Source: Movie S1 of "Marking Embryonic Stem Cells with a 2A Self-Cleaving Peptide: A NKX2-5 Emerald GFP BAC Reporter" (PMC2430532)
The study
The authors build modular cassettes for inserting a fluorescent reporter into a gene carried on a bacterial artificial chromosome (BAC). They make a mouse E14 embryonic stem cell line carrying a human BAC in which emerald GFP (EmGFP) is joined through a 2A self-cleaving peptide to NKX2-5, an early cardiac marker gene, and test it during differentiation towards cardiomyocytes.

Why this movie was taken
It is part of the characterisation of the reporter line. Living cells in an embryoid body made by the hanging-drop method are filmed at day 11 in a single panel through the GFP filter on an inverted widefield microscope. Green reports EmGFP, which is long-lived. Companion movies of the same region use phase contrast and the rhodamine filter (autofluorescence check). There are 201 frames; the printed clock runs from 0 to about 2 min 12 s (apparently hours:minutes:seconds), averaging about 0.66 s per frame. The first frame is blank white. No scale bar is given.

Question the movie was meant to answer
Where is there reporter fluorescence in this region, and what, if anything, do the fluorescent cells do over time?

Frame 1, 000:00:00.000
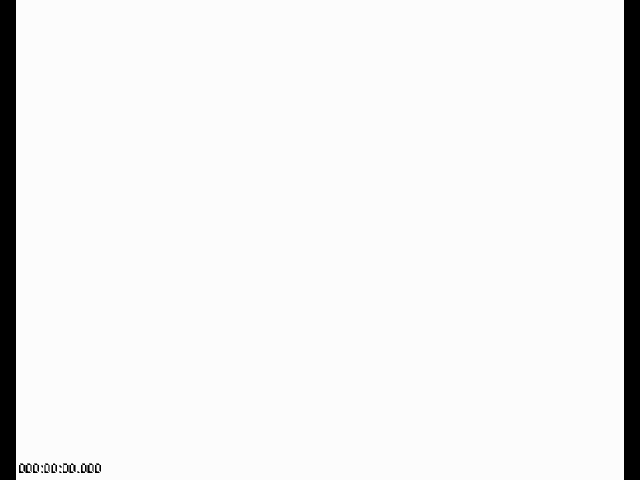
The system is an embryoid body, a ball of mouse embryonic stem cells that aggregated in a hanging drop and has been differentiating for 11 days. In other work, such aggregates form derivatives of all three germ layers, and by about this age some mesodermal cells have usually become cardiomyocytes that beat spontaneously. NKX2-5 is a transcription factor switched on early in cardiac progenitors and kept on in cardiomyocytes. Here its human gene sits on a BAC with EmGFP joined through a 2A peptide. The ribosome skips a peptide bond at 2A, so one transcript yields two separate proteins, and EmGFP should report cells in which the NKX2-5 regulatory DNA is or recently was active. Because EmGFP is long-lived, its brightness integrates expression over many hours; two minutes is too short to show the gene switching on or off. What this timescale can show is mechanics: if reporter-positive cells are working cardiomyocytes, calcium-triggered sarcomere shortening should move them rhythmically, and gap junctions should make neighbours move together.

The embryoid body's state cannot be read yet. The opening frame is uniformly blank, which is a recording artefact rather than tissue-wide EmGFP, so where the reporter is on, and whether those cells contract, remains open.

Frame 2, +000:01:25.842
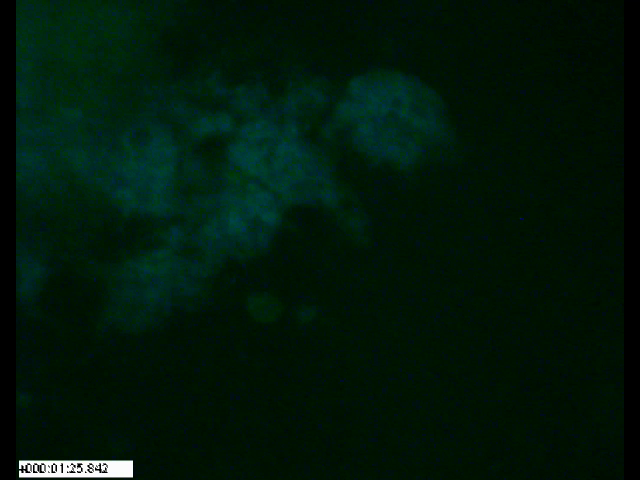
EmGFP is confined to part of this outgrowth, as expected if only some of the embryoid body's cells took the cardiac path. Signal fills a branching, connected group of clusters and a compact rounded lobe beside it, while gaps between them and the surroundings stay dark. Such patches probably arise because cardiac progenitors are specified by local signals and their descendants stay together. EmGFP freed at the 2A site should spread through each cell, which fits the diffuse glow, though single cells are not resolved.

Autofluorescence explains little of this main pattern: in the rhodamine companion the lobe and central clusters barely rise above the empty field. That companion does show the thicker side of the aggregate glowing, so the haze there is probably partly autofluorescence from thick tissue. The larger of the two round bodies outside the clusters also glows there and is probably an autofluorescent dying cell or clump; the smaller does not, so it could be a loose reporter-positive cell.

With a blank frame before it, this single view cannot show whether these cells beat, nor any change in expression.

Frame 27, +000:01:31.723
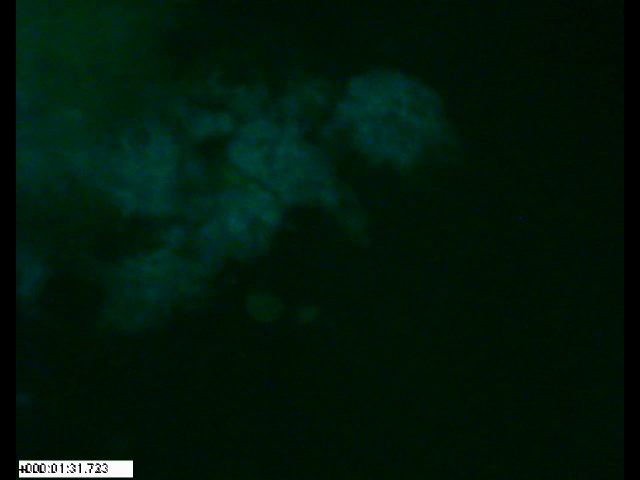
The EmGFP-positive tissue is beating. It contracts four times in these six seconds, near 1:26.3, 1:27.9, 1:29.7 and 1:31.5, and lies relaxed between. At each beat the outer edge of the rounded lobe is drawn inward by about 2% of the lobe's width, the flank projection is pulled toward its cluster, and the central clusters shift by less than 1% of that distance toward the lobe and each other. Because parts move in converging directions while the loose bodies barely move, stage drift or a focus change cannot explain it.

Each shape change fills only one or two frames, under about half a second, and then recoils. Such brief, repeated, shared deformation is what coupled cardiomyocytes produce: a calcium rise triggers sarcomere shortening, and cell junctions pull on neighbours. Those molecular steps are inferred, but beating by reporter-positive tissue supports the idea that EmGFP marks cardiac cells. Over whole cycles the clusters return to the same places, so the tissue is anchored and not migrating.

The clock jumps to 1:25.8 after the blank and then advances by about 0.23 s per frame, so the usable record covers seconds of contraction, not expression changes.

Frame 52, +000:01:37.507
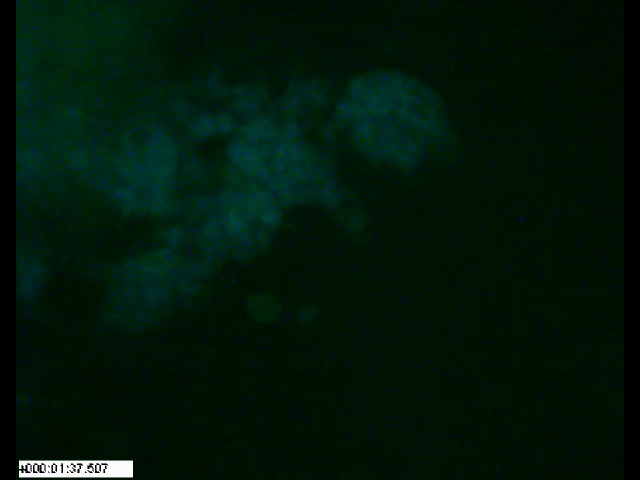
The EmGFP-positive tissue keeps beating, with contractions near 1:33.1, 1:35.0 and 1:36.6. The lobe's outer edge and the flank projection are pulled in together each time and spring back. The 1:35.0 beat spreads over two frames with a smaller displacement in each, probably because its peak fell between exposures, so it need not be a weaker contraction. In the current frame the tissue is relaxed, between beats: the cleft between the two central clusters is open and the projection extended.

The intervals of about 1.6 to 1.9 seconds suggest one pacemaking source driving the whole patch. Lobe and clusters contract within about one frame of each other, as expected if gap junctions pass the depolarisation from cell to cell, although this movie reports movement and not voltage or calcium. Passive tugging could carry some of the motion into neighbouring cells.

The pattern of EmGFP is unchanged from beat to beat, as expected of a long-lived protein.

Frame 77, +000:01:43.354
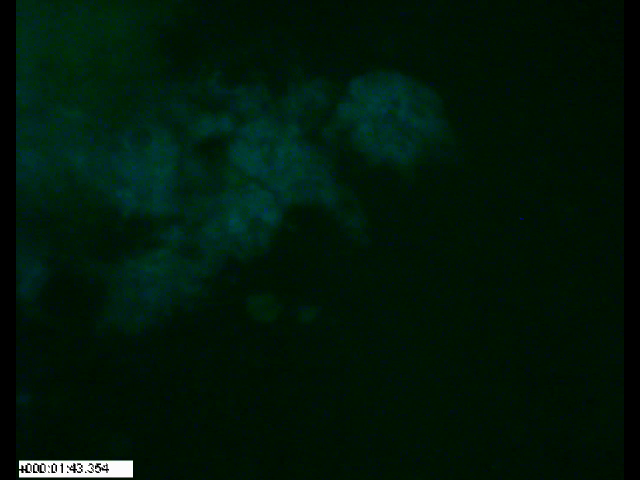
The EmGFP-positive tissue beats four more times, near 1:38.2, 1:40.0, 1:41.8 and 1:43.4, so the rhythm is now clearly sustained at about one contraction every 1.7 to 1.8 seconds. The current frame falls within the last of these: the lobe's outer edge is already drawn inward, by somewhat less than at a fully sampled beat, while the deeper cluster has hardly moved.

The cleft between the two central clusters stays open through contraction as well as rest. The neighbouring clusters therefore travel largely together across it, and the shortening shows best at the free edges, the lobe rim and the flank projection, where the least tissue resists. Between beats these edges return to the same positions. Recoil would follow if cardiomyocytes pumped calcium back into the sarcoplasmic reticulum and out of the cell, cross-bridges detached, and stretched contacts and matrix restored the shape; that mechanism is inferred.

EmGFP fades by only a few percent from the start of the record, more like bleaching or lamp change than a change in expression.

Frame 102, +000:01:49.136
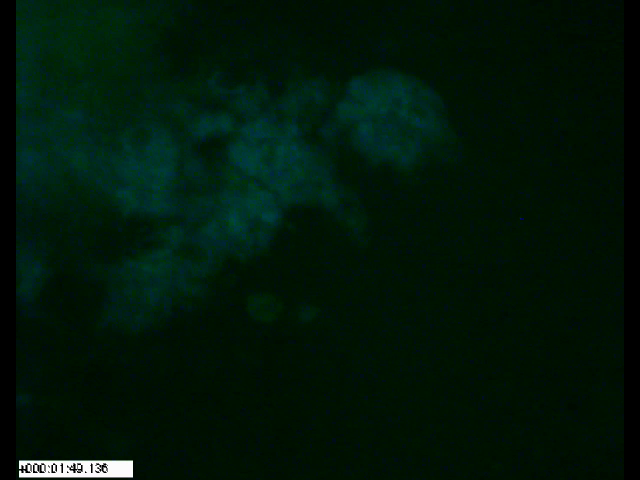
The EmGFP-positive tissue finishes the 1:43.4 contraction and then beats near 1:45.2, 1:47.0 and 1:48.9, keeping its rhythm of roughly 1.8 seconds. It is relaxed again in the current frame, with the lobe rim and flank projection extended.

The beat near 1:47.0 happens to be caught in two successive frames and hints at an order within the tissue. In the first, the lobe is already well displaced while the lower central cluster has scarcely moved; in the next, 0.2 seconds later, that cluster and the deeper one have moved too. A contraction wave starting nearer the lobe could do this, with depolarisation spreading through gap junctions. Slower mechanical transmission into thicker tissue would look the same, and one beat at this frame rate cannot fix the direction.

EmGFP keeps its distribution. The regular movement makes quiescent progenitors an unlikely explanation for the whole patch, though some positive cells could be carried passively by beating neighbours.

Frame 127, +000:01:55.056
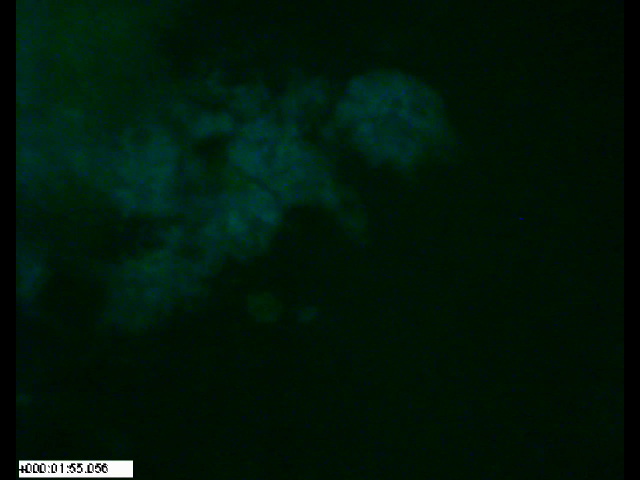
The EmGFP-positive tissue contracts three times, near 1:50.5, 1:52.5 and 1:54.1, and is relaxed in the current frame. The lobe rim and flank projection are pulled inward and recoil each time, returning to the same positions, so the beating leaves no lasting deformation.

Intervals of about 1.6 to 1.9 seconds correspond to roughly 34 beats per minute. In other work, mouse embryonic stem cell-derived beating areas at days 11 to 12 contracted at about 50 per minute (PMC5744947), so this patch is slowish but of the same order. A cooler dish on the microscope, or immature pacemaker currents, could slow it; the movie does not separate these. The relaxed state fills most of each cycle, which leaves time for calcium removal and slow pacemaker depolarisation before the next beat.

The EmGFP pattern stays fixed and its brightness nearly so over these seconds, which cannot show whether the NKX2-5 regulatory DNA is still active.

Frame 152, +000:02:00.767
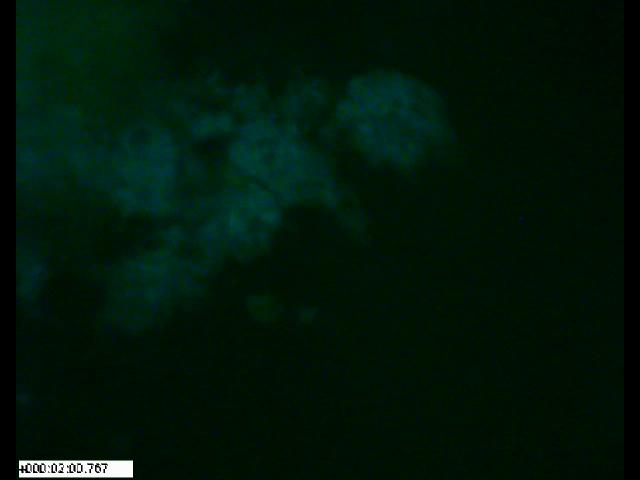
The EmGFP-positive tissue contracts near 1:55.7, 1:57.6 and 1:59.2 and is again relaxed in the current frame. The movement keeps its pattern: lobe, flank projection and central clusters converge within about a frame of one another and then recoil, as an electrically coupled patch would.

The small round dark spot in the cluster deeper in the aggregate keeps its contrast and moves with that cluster by a small amount at each beat. It is therefore part of the tissue, perhaps a small fluid-filled cavity, common in embryoid bodies, or EmGFP-negative cells enclosed by positive ones. It is not visibly squeezed shut by contraction. The deeper cluster shifts less than the lobe rim, which could mean weaker contraction there, or that the thick surrounding tissue holds it.

The EmGFP pattern is unchanged; steady fluorescence alone could not identify cardiomyocytes, but its association with rhythmic shortening makes that identity probable.

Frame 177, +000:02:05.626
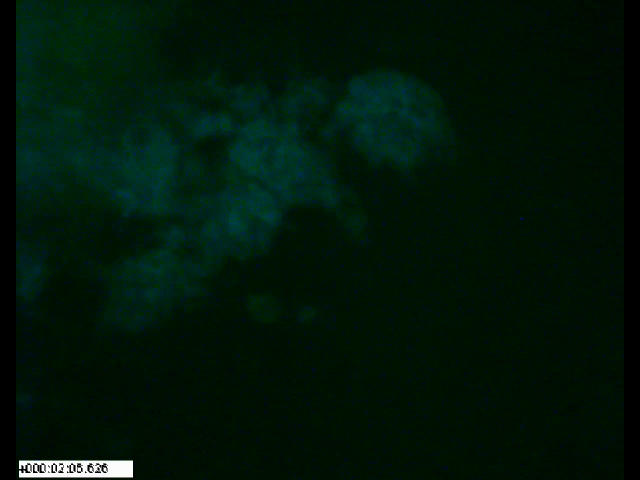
The EmGFP-positive tissue contracts near 2:01.0, 2:03.5 and 2:05.4, and its rhythm becomes less regular. The gap between the first two is about 2.5 seconds, against about 1.8 seconds for the earlier beats, and the next is back near 1.9 seconds. The tissue simply stays relaxed for longer and then resumes, with the lobe rim and flank projection pulled in as before. It is relaxed in the current frame (the clock there probably reads 2:06.6).

A single lengthened interval could arise if the pacemaking cells depolarised more slowly that time, or if an impulse failed to spread through the patch. Young cardiomyocyte tissue has no nervous control to steady it, so some variation in beat interval is unsurprising. A very weak beat hidden in the gap cannot be wholly excluded, although no movement stands out from the resting noise there.

The cleft and the dark spot in the deeper cluster persist, so they are lasting parts of the tissue's architecture.

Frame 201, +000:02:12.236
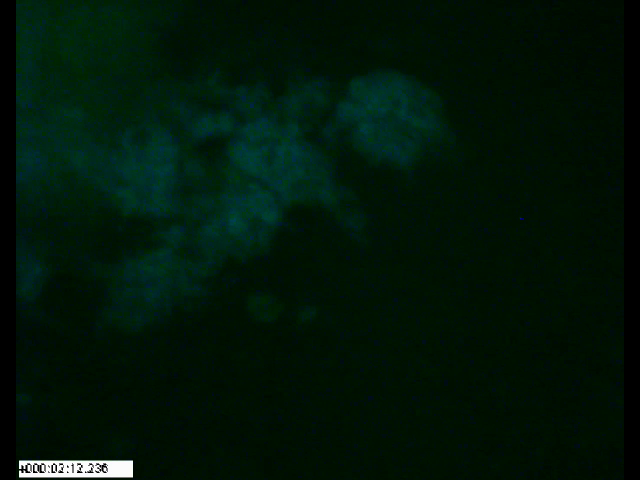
The EmGFP-positive tissue goes on beating to the end of the record, with contractions near 2:06.9, 2:08.8 and 2:10.6. In the final frame, at 2:12.2, the lobe rim and flank projection are again partly drawn inward, so the movie stops during another contraction. The first of these beats followed its predecessor by only about 1.5 seconds, after which the intervals returned to nearly 1.9 seconds, as if the rhythm briefly quickened after its long pause and then settled.

The tissue has contracted 26 times, plus this last partly recorded beat, at a mean interval of about 1.8 seconds. Its clusters, cleft and lobe are otherwise where they began, so it beats in place and does not migrate. EmGFP has faded by only about 3 to 7 percent, more like bleaching or lamp decline than altered expression.

Overall, the reporter marks tissue that contracts as a unit, which makes cardiomyocytes the probable identity of at least some positive cells. Individual cells are not resolved, so some could be non-beating progenitors carried along by their neighbours.

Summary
Within a day-11 embryoid body, cells that activate the human NKX2-5 regulatory DNA should make NKX2-5 and, by ribosome skipping at 2A, separate EmGFP. Long-lived EmGFP marks past or present activity. The labelled tissue beats, which is what working cardiomyocytes among these cells would do.

After the blank frame at 0, usable images run from 1:25.8 to 2:12.2. Signal fills branching, connected clusters and a neighbouring rounded lobe, with darker gaps and surroundings, so only some cells probably took the cardiac path. The positive tissue contracts 26 times, with another beat under way in the last frame, at a mean interval of about 1.8 seconds (34 per minute). At each beat the lobe's outer edge moves inward by about 2% of the lobe's width, the flank projection is pulled in, and the clusters converge slightly; within about half a second they recoil. Calcium-triggered sarcomere shortening and coupling through cell junctions are the probable mechanism but are not imaged. The tissue returns to the same place after each beat, and brightness falls by only about 3 to 7 percent, as expected from bleaching or lamp decline.

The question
Largely answered. Reporter fluorescence lies in the branching clusters and lobe, and this tissue beats rhythmically in place without migrating; clear beats can be seen at 1:27.9, 1:38.2 and 2:01.0. The phase-contrast companion shows beating at a similar rate, with its strongest movement in the lobe and central clusters. In the rhodamine companion the lobe and central clusters are barely above the empty field, so most of their signal is probably EmGFP. The haze over the thick side and the larger outlying body are visible there and are probably partly or mainly autofluorescence. Whether every positive cell contracts is unresolved, because single cells are not seen and passive tugging would move neighbours. Parental cells without the reporter would complete the control.

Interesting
1. The rhythm is fairly regular but pauses once: about 2.5 seconds pass between the beats at 2:01.0 and 2:03.5, and the beat at 2:06.9 then comes early, about 1.5 seconds after its predecessor. A variable pacemaker or failed conduction could explain this. Confidence is high for the timing, low for the cause. Faster calcium imaging with a red dye, or microelectrode recording, would distinguish them.

2. The lobe may lead the beat. Near 1:47.0 it is displaced about 0.2 seconds before the lower central and deeper clusters, and averaged over beats the deeper cluster and flank lag slightly, by less than a frame. A contraction wave from the lobe or slow mechanical transmission through thick tissue would both fit. Confidence is low. High-speed calcium or voltage imaging, with staining for connexin 43 and cardiac troponin T, would test it.

3. The cleft between the two central clusters stays open during contraction, and a dark spot persists in the deeper cluster. The spot could be a fluid-filled cavity or EmGFP-negative cells. Because the clusters and lobe beat together, within about one frame, they probably belong to one coupled tissue despite the gaps. Confidence is moderate. Confocal sections with nuclear and membrane dyes would show the connections.

